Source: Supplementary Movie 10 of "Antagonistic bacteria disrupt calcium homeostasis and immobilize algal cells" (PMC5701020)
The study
The authors examine how the bacterium Pseudomonas protegens interacts with the green alga Chlamydomonas reinhardtii, and test whether orfamide A, a cyclic lipopeptide the bacterium secretes, acts on this and other flagellated algae.

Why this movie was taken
It is the "before" recording of a before/after pair for Gonium pectorale, a colony-forming flagellated green alga (order Volvocales, strain CCAP 32/4). About 18 µl of culture (about 3 million per ml) was placed as an open drop on an 8-well glass slide; no orfamide A has been added yet. Single-panel bright-field microscopy, greyscale, with no stain or fluorescent marker. Algae lie at different depths, so many are out of focus. Scale bar 100 µm. No clock is printed; the frame interval and duration are not stated. Identification rests on the caption and file order; the frames carry no species label, and many objects look like single round bodies rather than obvious colonies.

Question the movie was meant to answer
What is the motility of these algae in the drop before any compound is added?

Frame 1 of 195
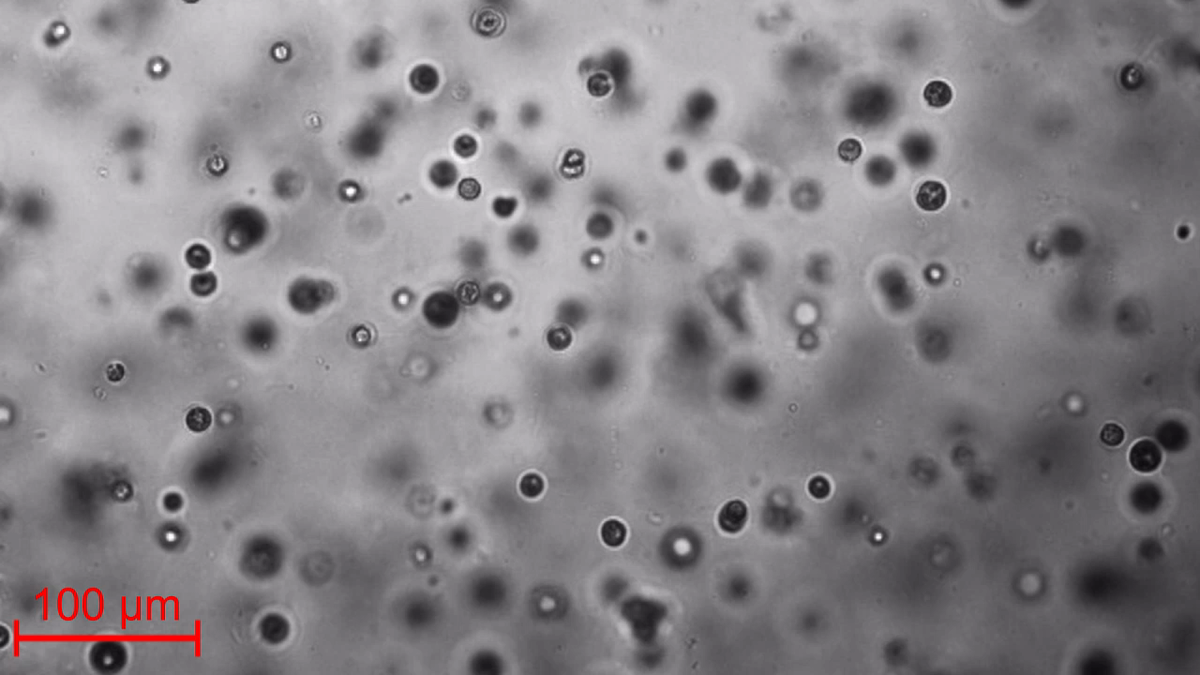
The drop holds a dense suspension of untreated green algae, catalogued as Gonium pectorale, whose swimming will be the baseline for judging orfamide A. Gonium typically forms a flat plate of 8 or 16 Chlamydomonas-like cells held in extracellular matrix. Each cell carries two flagella, in which dynein slides microtubules against each other using ATP. In intact colonies, the central cells' flagella mainly pull the plate forward, while those of the peripheral cells also spin it. Calcium and light signals adjust the beat, letting the alga steer toward suitable light. The experiment asks whether a bacterial lipopeptide disrupts this motility, perhaps by acting on the membrane or calcium signalling.

Here, most sharply focused algae are separate, round, dark bodies about 8–18 µm across, closer to single cells than to plates. Some lie in pairs or small clumps, which could be division products, colony fragments or chance overlap at different depths. Many colonies have therefore probably dissociated, though an edge-on plate would be hard to recognise. The dark, granular interiors fit cells packed with chloroplast and storage material; the paler, refractile bodies may be unhealthy cells or simply cells at another focal depth. Flagella are not resolved, and one still frame cannot tell swimmers from resting cells.

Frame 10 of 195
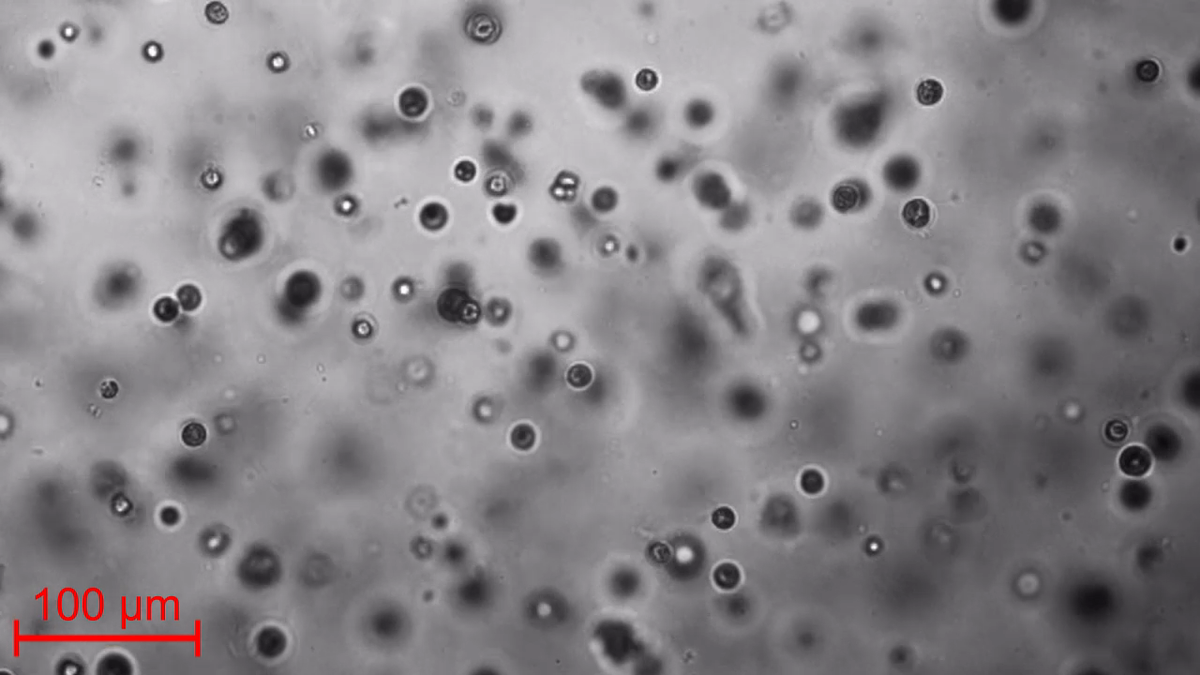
Many of the algae are swimming, so the population already shows a motile baseline without orfamide A. Several sharply focused round bodies travel about 25–30 µm, one to three body diameters, while many others barely move. Near neighbours head in different directions, one drifting up as another crosses sideways below it. A single current would carry neighbours together, so flagellar propulsion is the likelier cause, although convection in the open drop may add to it. Without a frame interval, I can't convert these steps to speed.

Some clumps now resolve. Two overlapping bodies in the lower middle separate by about 30 µm, so they were not firmly joined. By contrast, a pair on the left turns together while keeping its spacing, as two cells held by shared matrix would, though brief side-by-side swimming is possible. Independent movement of the single bodies supports the idea that many are not in intact plates. The nearly stationary ones may be resting, damaged or swimming mainly in depth.

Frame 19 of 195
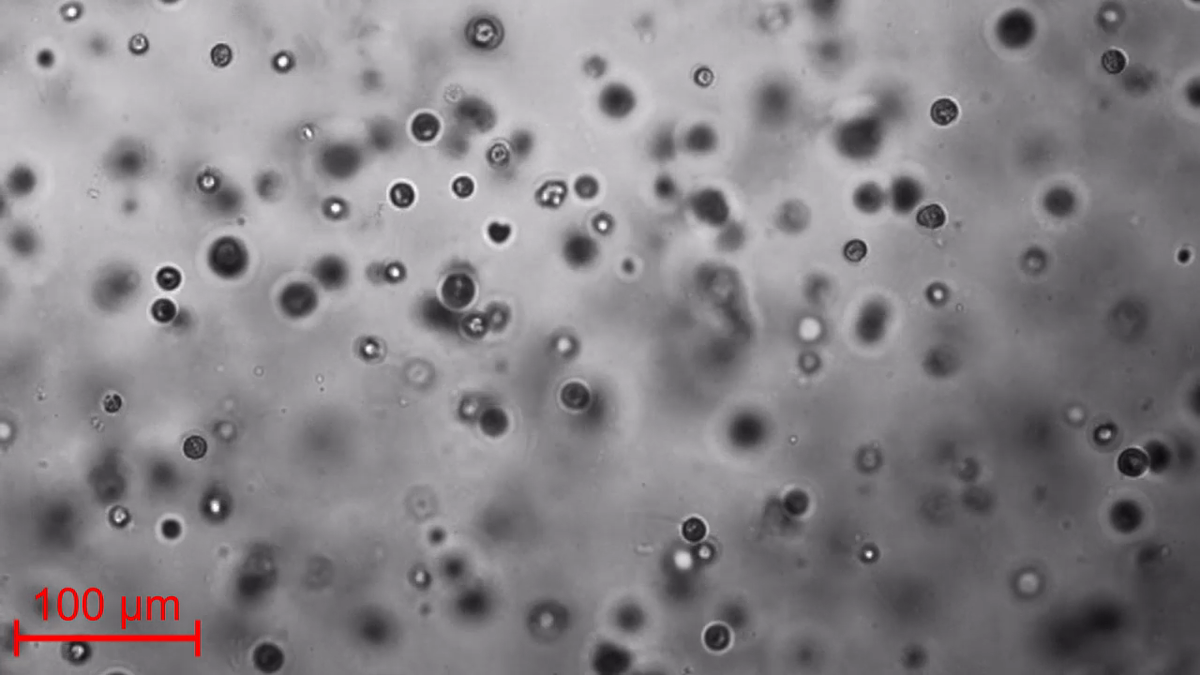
Flagellar swimming continues, now against a slow shared drift. Many algae that seemed nearly still, and even small specks, move roughly 5–10 µm in the same direction, which suggests passive flow in the open drop, though some bodies at other depths hardly move. Against this, the active cells stand out: one near the top travels about 30 µm sideways, another in the lower middle about 30 µm downward, and others go upward against the drift. One of these also blurs, so it is probably swimming in depth as well.

The left pair swims as a unit. It turns about 120° clockwise while its midpoint advances roughly 12 µm along an arc, against the drift, as two linked cells with unequal flagellar thrust would. Its cells overlap to about 13 µm apart near frame 12, then reappear about 17 µm apart; a brief tilt out of the focal plane explains this better than separation. An elongated body on the right also swings from horizontal to nearly upright in place, perhaps a doublet or an edge-on colony. A compact refractile cluster near the centre stays together, a candidate colony fragment.

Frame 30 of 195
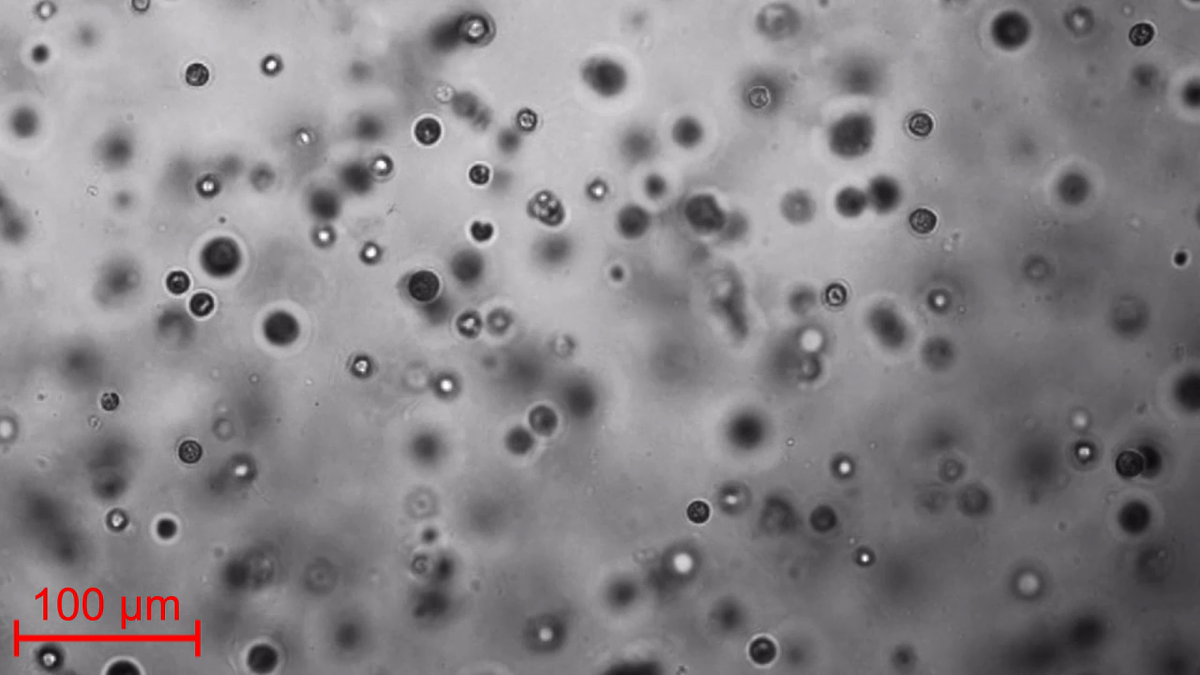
Swimming continues against a weak drift of a few micrometres. Single algae travel about 20–30 µm in different directions, one crossing sideways near the top and another moving down to the right of centre. Two algae below the centre approach each other from opposite sides, which a shared current cannot explain but flagellar thrust can.

The left pair turns steadily clockwise through about 130°, close to 12° per frame, with its spacing held at 16–17 µm, so a matrix link is the best explanation. Its midpoint also moves about 16 µm, curving round rather than staying put, so unequal beating seems to steer a pair that is swimming, not merely spin it. The blurred elongated body on the right also keeps turning.

The compact cluster briefly shows four refractile units, which fits a small colony or fragment, although four daughter cells still held together would look similar. A dark single body passes across it, so their contact is overlap, not attachment.

One swimmer left of the cluster changes from dark to bright-centred as it moves about 20 µm, so focal depth can produce the refractile look without poor health.

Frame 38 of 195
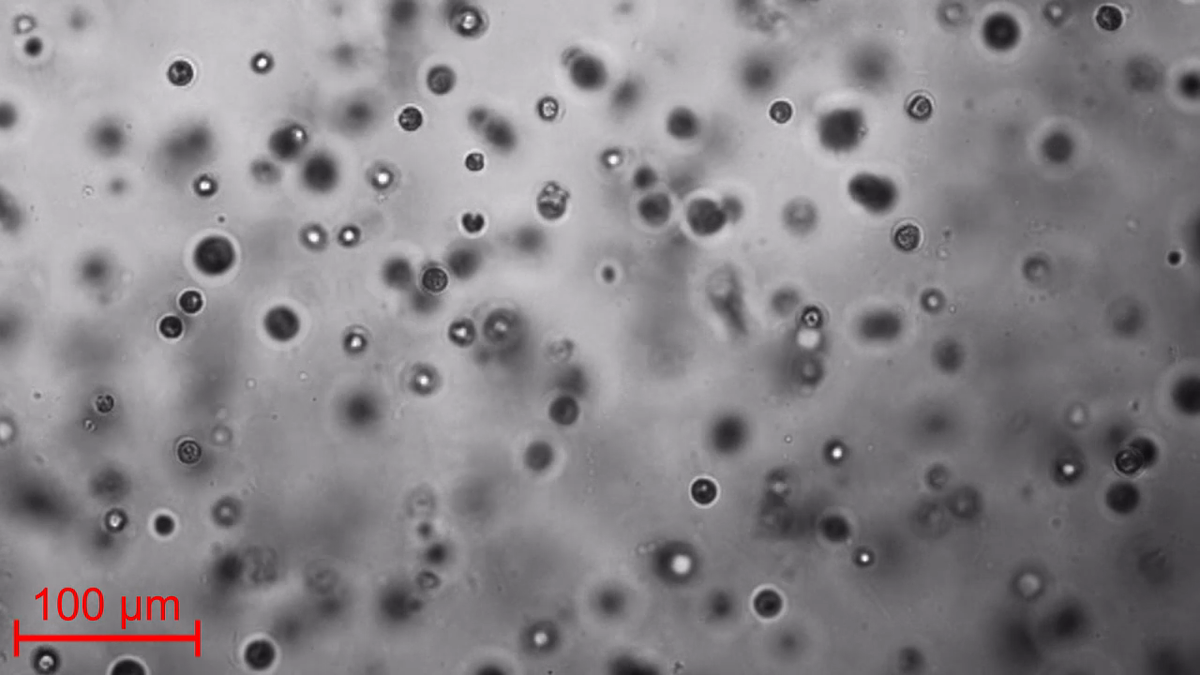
Flagellar swimming goes on, and some algae follow tight curves that bring them back near where they started. The left pair rotates another 85° or so clockwise at a spacing near 17 µm and completes its first full turn by about frame 33. Its midpoint advances roughly 13 µm relative to the drift, so the pair is swimming round a loop about 17 µm wide, one loop for each turn. That is how a body with steady off-centre thrust moves. A second, blurred pair above and to its right turns by about the same angle, with its members staying roughly 20–23 µm apart. The elongated body on the right swings through upright to nearly horizontal. All three turn in the same sense, while nearby single bodies hardly shift, so a local eddy is unlikely. Joined cells would turn this way, though paired circling without a link remains possible for the blurred pair.

Other cells travel further: two algae below the centre drift apart from about 17 to 28 µm, and one blurred swimmer nearby moves steadily about 40 µm. The four-unit cluster stays intact with little travel. Untreated motility is therefore mixed: travelling singles, looping or turning groups and nearly still bodies.

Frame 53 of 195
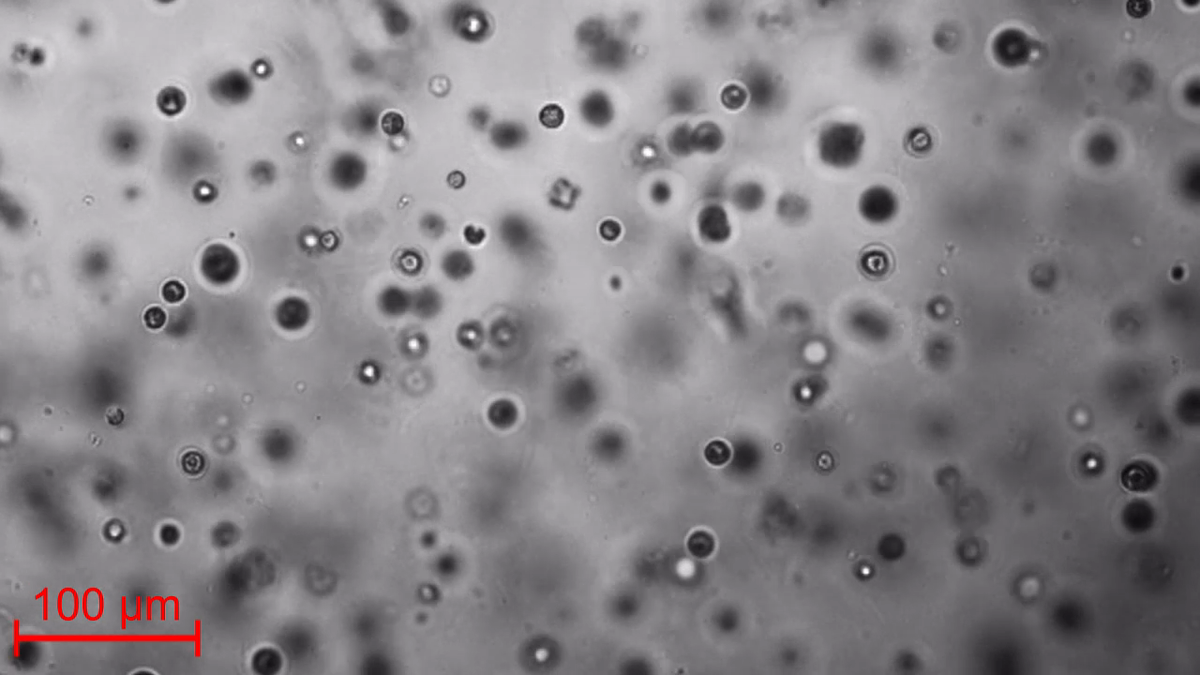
Untreated motility stays mixed, and this interval helps separate linked cells from chance neighbours. The left pair makes about half a turn at a spacing near 17 µm, so its two cells have swapped places. That is roughly 11–12° per frame, much as before, while the midpoint crosses to the other side of its small loop, as steady, unbalanced flagellar thrust on two cells joined by matrix would produce. It is not alone in curving: about a third of the actively moving algae bend their paths by more than 150°, about equally clockwise and counterclockwise.

The blurred pair above and to its right, which I took for a probable colony fragment, instead separates steadily from about 25 to 77 µm, so those were independent algae that briefly circled each other.

The compact cluster turns to show four units in a square around a central gap. Gonium's four central cells, or a four-celled colony, have this arrangement, which strengthens the colony reading, although four retained daughter cells remain possible. It hardly travels.

Some single algae take straighter paths: one below the centre covers nearly 50 µm obliquely upward, while another moves about 35 µm sideways, so flagellar propulsion still outpaces the weak drift.

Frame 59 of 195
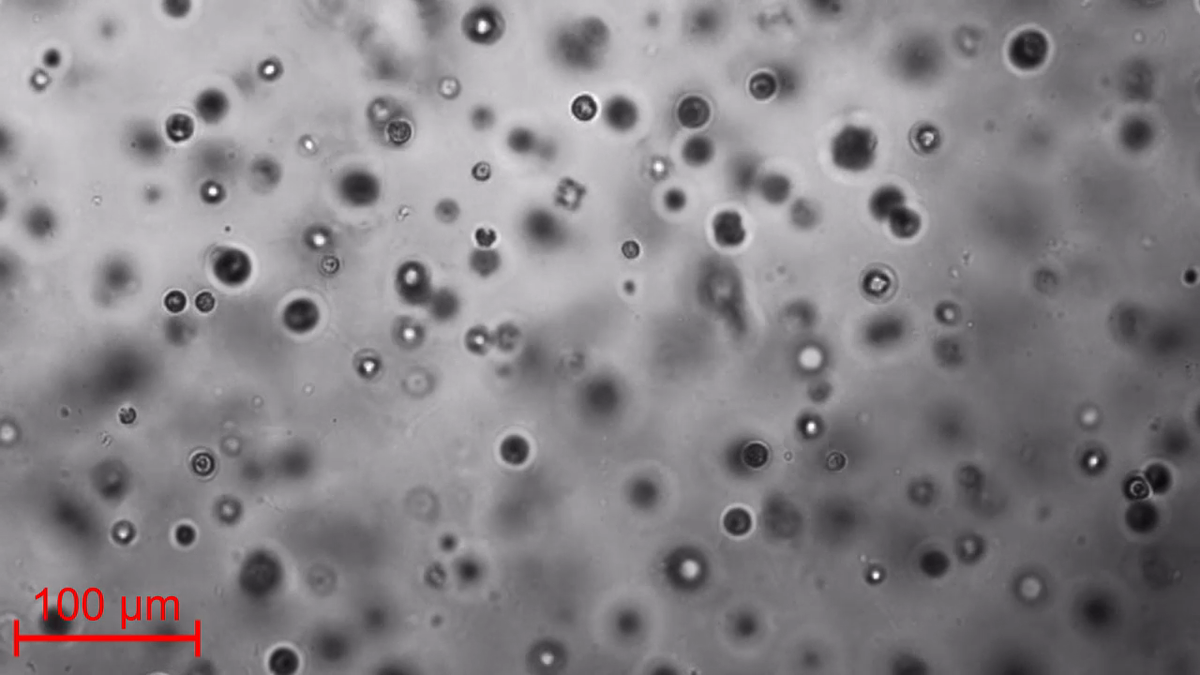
The untreated population keeps its mix of translating, turning and nearly still algae, with steady flagellar thrust still the likeliest driver. The left pair turns almost another 60°, about 10° per frame, at a spacing of 17–18 µm, as expected if two cells are held by matrix. A blurred, overlapping pair right of centre turns roughly 90° the opposite way, then its members separate from about 14 to 21 µm. Opposite turning argues against one field-wide eddy, and the separation shows again that brief circling alone cannot identify a colony fragment.

Farther right, one dark body resolves into two about 15 µm apart within a few frames. They were probably overlapping at different depths; nothing here shows division.

Single swimmers below the centre travel about 20 µm downward, sideways or obliquely upward, exceeding a rightward drift of roughly 5 µm. The four-unit cluster stays intact and moves little beyond that drift, so no effective colony propulsion is evident.

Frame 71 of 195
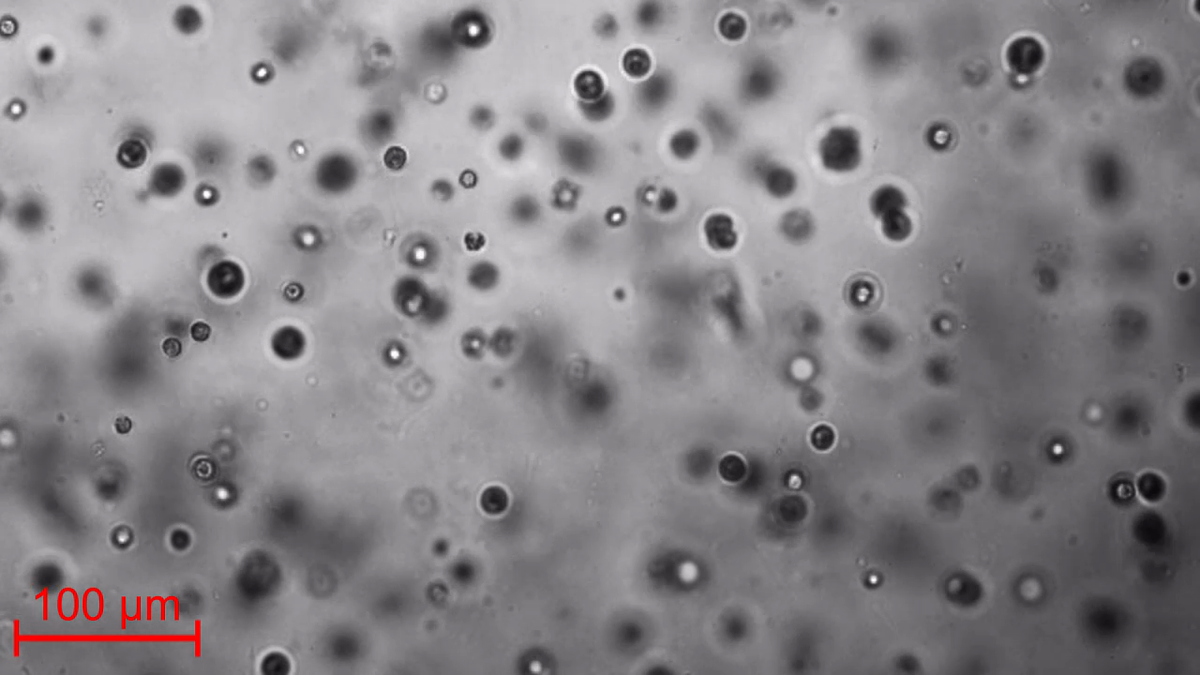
Flagellar swimming continues unabated, and the left pair is carried along one side of its loop. Its two cells turn clockwise through about 150° at roughly 12–13° per frame, with spacing mostly near 16–19 µm, while their midpoint moves about 20 µm downward. The turn and the curved advance stay in step, as linked cells with unequal thrust would produce: the pair keeps pushing along its own axis as that axis rotates. A neighbouring single alga moves about 17 µm the same way, so local flow may add a little.

The blurred elongated body on the right makes just over half a turn, almost in place, in the same sense as the left pair. It again behaves like a doublet or edge-on fragment, though blur hides its cell number.

About a quarter of the active algae also curve by more than 150°, most of them clockwise. Others travel further: two near the top move about 35–40 µm obliquely upward, one below the centre about 30 µm downward, and another about 30 µm sideways. These opposing paths exceed the weak drift, now about 5 µm leftward. The four-unit cluster stays intact and barely advances, so whether its flagella are active remains unknown.

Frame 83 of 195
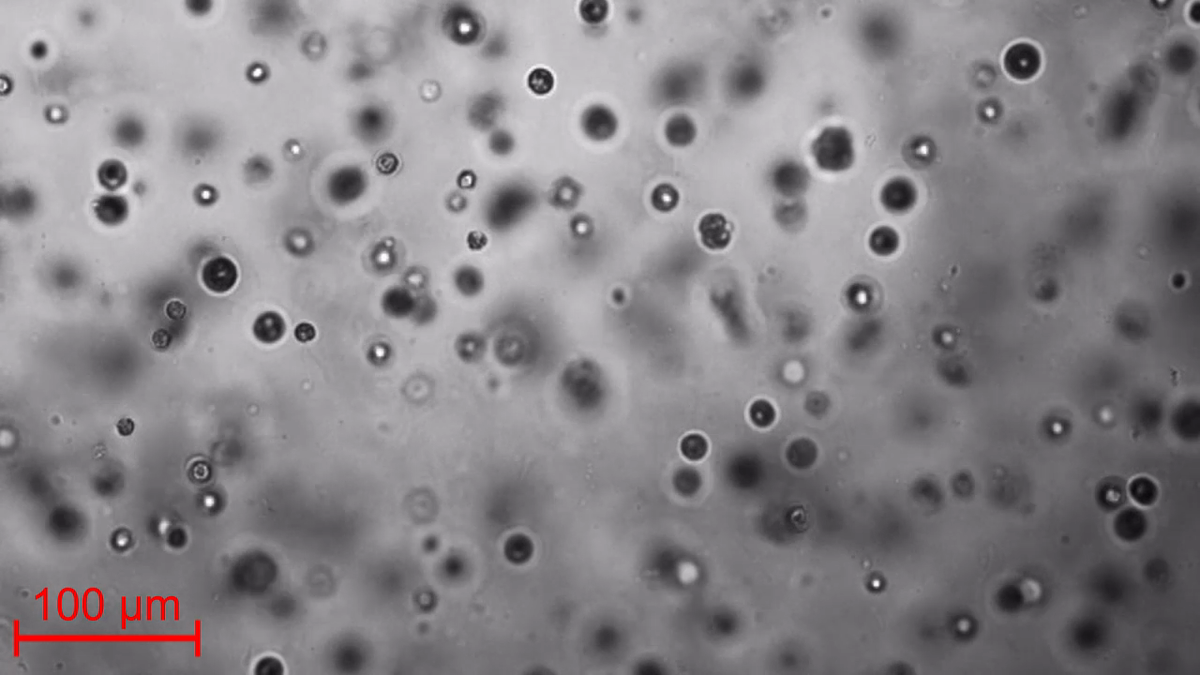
Flagellar motility persists, and the left pair returns round its loop. It turns clockwise by another 140° or so at a spacing near 17 µm, while its midpoint moves about 13 µm up and leftward, undoing its earlier descent as the far side of a circle should. Nearby, a single alga swims about 24 µm downward, so a shared current cannot account for both. A second blurred, elongated body, close to the right-hand edge, makes more than half a turn while following an arc of tens of micrometres; the earlier one nearer the middle keeps turning almost in place. Linked cells with unequal thrust could curve like this, although blur hides their cell number. Roughly a quarter of the active algae also turn through more than 150°, mostly clockwise.

Two dark algae in contact right of centre separate steadily from about 13 to 27 µm, so matrix was not holding them. Singles below the centre travel 25–35 µm in differing directions.

A roughly 20 µm body near the centre now shows several lobes while barely advancing. It could be a compact young colony or a mother cell with retained daughters. The four-unit cluster remains intact and nearly still.

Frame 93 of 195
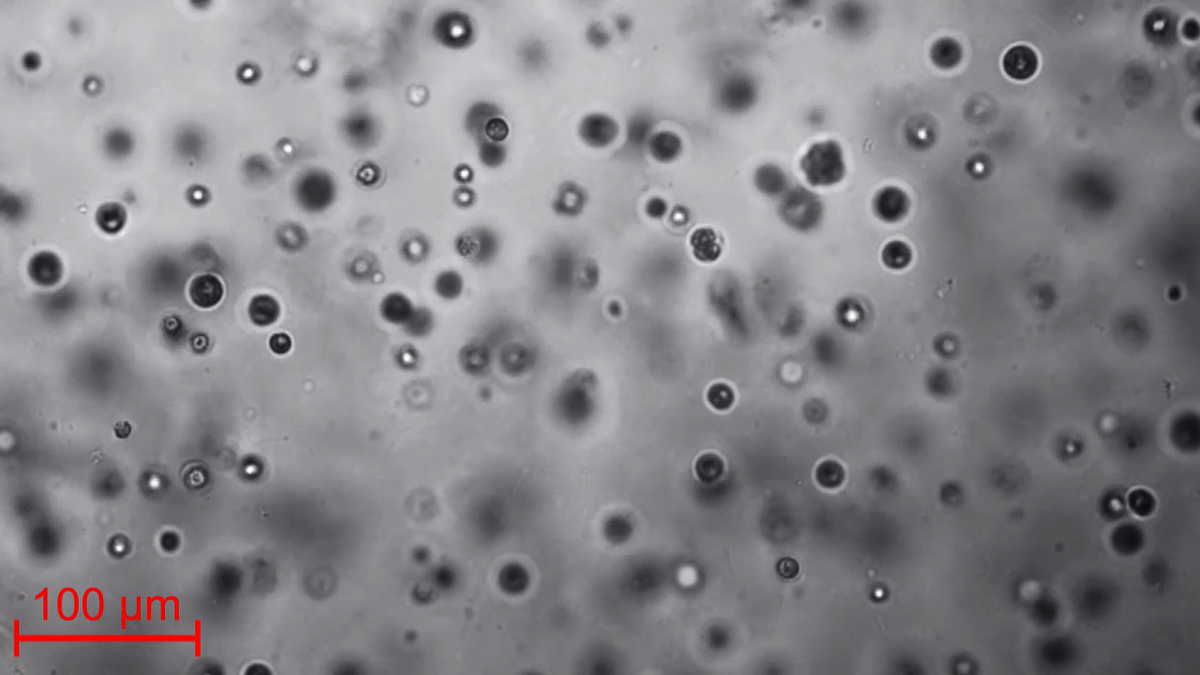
Flagellar propulsion keeps dispersing the unlinked algae. Two dark cells at the upper left, nearly touching at about 18 µm, separate steadily to 45 µm, so matrix was not joining them. Below the centre, neighbouring singles travel 20–45 µm in differing directions, well beyond the slight drift. The left pair, still spaced near 17 µm, turns roughly another 95° clockwise and keeps moving round its loop.

A blurred, elongated body left of centre swings quickly, then looks broad and rounded as it moves about 45 µm and fades. A flat Gonium plate tumbling from edge-on toward face-on would look like this, though a doublet or defocus could too. The elongated body near the right-hand edge also shortens and rounds up while curving about 45 µm downward, so some probable colonies do propel themselves. By contrast, the four-unit cluster and the lobed bodies barely travel.

Near the centre, one apparent body resolves into two 14 µm apart within a few frames, probably overlapping swimmers rather than a division.

